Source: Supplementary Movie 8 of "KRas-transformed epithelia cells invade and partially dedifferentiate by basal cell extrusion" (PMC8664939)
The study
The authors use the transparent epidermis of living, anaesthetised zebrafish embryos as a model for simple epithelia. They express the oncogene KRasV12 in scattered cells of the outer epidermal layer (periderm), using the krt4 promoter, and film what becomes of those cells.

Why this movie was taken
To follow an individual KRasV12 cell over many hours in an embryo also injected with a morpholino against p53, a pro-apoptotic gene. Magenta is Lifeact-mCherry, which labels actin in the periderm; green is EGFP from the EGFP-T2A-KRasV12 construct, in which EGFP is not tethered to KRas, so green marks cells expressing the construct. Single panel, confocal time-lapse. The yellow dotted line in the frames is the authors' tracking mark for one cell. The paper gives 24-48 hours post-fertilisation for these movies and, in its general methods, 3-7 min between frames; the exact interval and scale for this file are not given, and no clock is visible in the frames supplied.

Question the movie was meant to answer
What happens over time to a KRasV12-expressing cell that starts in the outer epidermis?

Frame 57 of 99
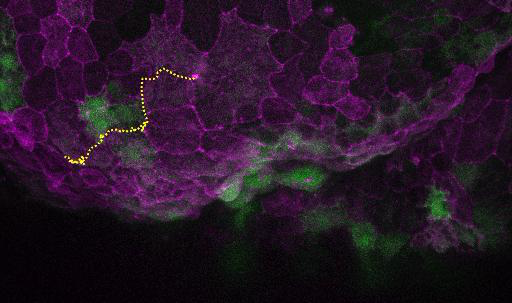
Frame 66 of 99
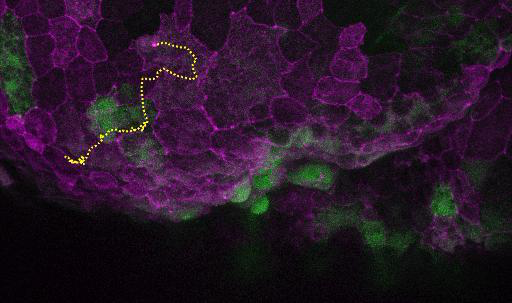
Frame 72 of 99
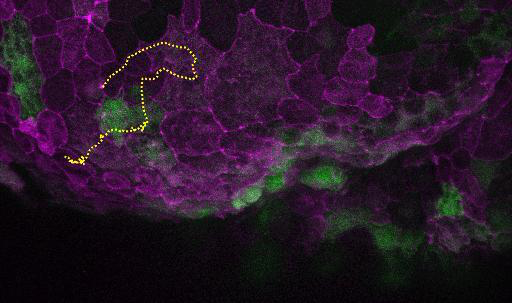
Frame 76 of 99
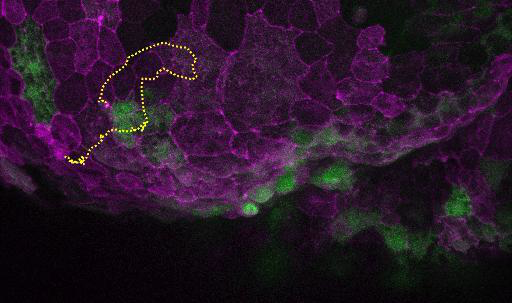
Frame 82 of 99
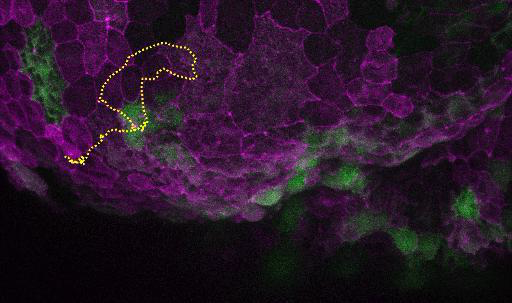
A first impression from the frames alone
The moving body looks polarised: a pale Lifeact body leads and an actin-dense spot trails. Frames: a pale rounded Lifeact body keeps pace with the bright spot across several borders, mostly ahead of it (clear at 65-72), so the tracked spot is only part of a larger object. Knowledge: amoeboid cells often concentrate actin at a rear uropod or lead with a rounded, actin-poor front. Inference: a periderm-derived cell may have switched to amoeboid movement. Leukocytes should not express krt4-driven Lifeact, so a phagocyte would need to have acquired the label.

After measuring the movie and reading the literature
Tracked "cancer cell" spot has a pale companion
In one track from one movie, the bright dot that the authors followed as an invading KRas cell moves together with a paler round body that sits on its forward side but often well off to one flank, so the object could be a front-to-back polarised cell or a scavenger cell carrying pieces of a dead one.

First, what could not be tested: the identity of the object. The movie has no nuclear, membrane or leukocyte label, and there is one track.

The authors follow a bright Lifeact spot as a KRasV12 cell that has left the outer epidermis. The first reader saw a paler body ahead of it at frames 64-74. A pale round body does travel with the spot: it crosses a nearly black cell, forms its own intensity peak most clearly at 65-70, and its excess label is 61 units against 2 on the opposite side.

"Leads" needs narrowing. The body is in the forward half-plane in 27 of 29 frames (46-74) and 9 of 9 at 64-72, but within 45 degrees of travel in only 18 of 29 and 4 of 9. At 67-71 it is nearly side-on. It follows the heading of about four frames earlier, and shifting the two series against each other gives similar scores for small shifts, so one large turn cannot establish polarity statistically. It is not an effect of the drawn track: with a mirrored mask, forward exceeds rear in 27 of 29 frames. It is not a fixed optical offset either, because the body changes side as the path turns.

Two explanations remain. A living, polarised KRas cell fits the forward position and the body's green/blue ratio (0.37 against 0.14 for Lifeact features), though flank positions also have raised ratios, so residual EGFP is not proven. A phagocyte carrying two pieces of debris fits the several green and magenta bodies at frames 6-15 and the spot's loss of green by about frame 34. I lean narrowly to the phagocyte (about 55% against 35%). Against it, the authors report no macrophage overlap in other, EGFP-positive cells.

Fig. 3a,b and the text on this movie describe extrusion and migration, not the pale body. Reviewers proposed a phagocyte for this same movie, and one was still unconvinced after revision. None of five other movies opened shows the arrangement clearly, and none is a fair test.

The nearest paper opened shows zebrafish phagocytes engulfing Ras-transformed skin cells; another measures front-rear Lifeact in skin macrophages. What is left as new is the geometry of one unidentified object. The practical value is a caution: the tracked spot is only part of a larger moving object. One z-stack movie with nuclear and leukocyte labels would decide.

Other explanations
(1) About 35%: a living extruded KRas cell with a rounded body forward and an actin-dense spot behind. FOR: forward half-plane in 27 of 29 frames, side reverses as the path turns, green/blue 0.37 against 0.14, and the paper says extrusion pinches off the apex and dims the green. AGAINST: only 4 of 9 frames (64-72) within 45 degrees of travel; nearly side-on in 67-71; alignment follows past heading; no nucleus or outline visible; the spot could be retained apical remnant and not a motility structure. Missing tests: membrane and nuclear label, ROCK or Arp2/3 inhibition.
(2) About 7%: two neighbouring cells or fragments, or one pulled by the other. FOR: variable distance. AGAINST: they stay together through a large turn.
(3) About 3%: defocused spot, track overlay, fixed channel offset or underlying tissue. AGAINST: separate peak, mirrored mask, change of side, motion against tissue.

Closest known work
Nearest opened: PMC3001901 (selected passages). HRasV12-transformed cells in zebrafish larval skin are contacted, tethered and engulfed by neutrophils and macrophages, with labelled debris inside. Same: Ras cells, larval skin, labelled debris in phagocytes. Differs: melanocytes/goblet cells, leukocyte markers; no cargo-behind-body geometry in the passages read. Left as new: only the forward-and-sideways geometry of one unidentified object.
PMC12516128 (opened, selected passages): Lifeact is about equal in leading and trailing halves of adult zebrafish Langerhans cells, and enriched in the trailing half after nocodazole. Same: Lifeact front-rear comparison in migrating skin cells. Differs: adult, immune, label expressed by the phagocyte.
PMC13503823 (abstract opening only): endo-lysosomes gather at the uropod of T cells.
PMC7479939 and PMC12491826 (abstract openings only): macrophages guide or pull labelled airineme vesicles in zebrafish.
PMC4221567 (abstract opening only): HRasV12 in zebrafish epidermis causes EMT and leukocyte infiltration.

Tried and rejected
Track overlay hiding the rear: mirrored mask, forward excess persists. Fixed optical offset: rejected, the body changes side. Defocus halo: rejected by a separate peak. Tissue drift: subtracted. My impression from frames 49-51 that the body anticipates turns: rejected by the lag analysis. Straight-ahead leading: not supported. Circular-shift significance: not obtained. Residual EGFP as proof of a KRas cell: not secure, since flank positions also have raised green/blue. Automatic detection of the newest track dot was too noisy; spot positions were seeded by eye and refined to a local maximum, so they carry some hand choice. Frames 38-45 gave no consistent body direction; 75-98 were sampled by eye only, with no clear pale body. The claim is limited to about frames 47-73.

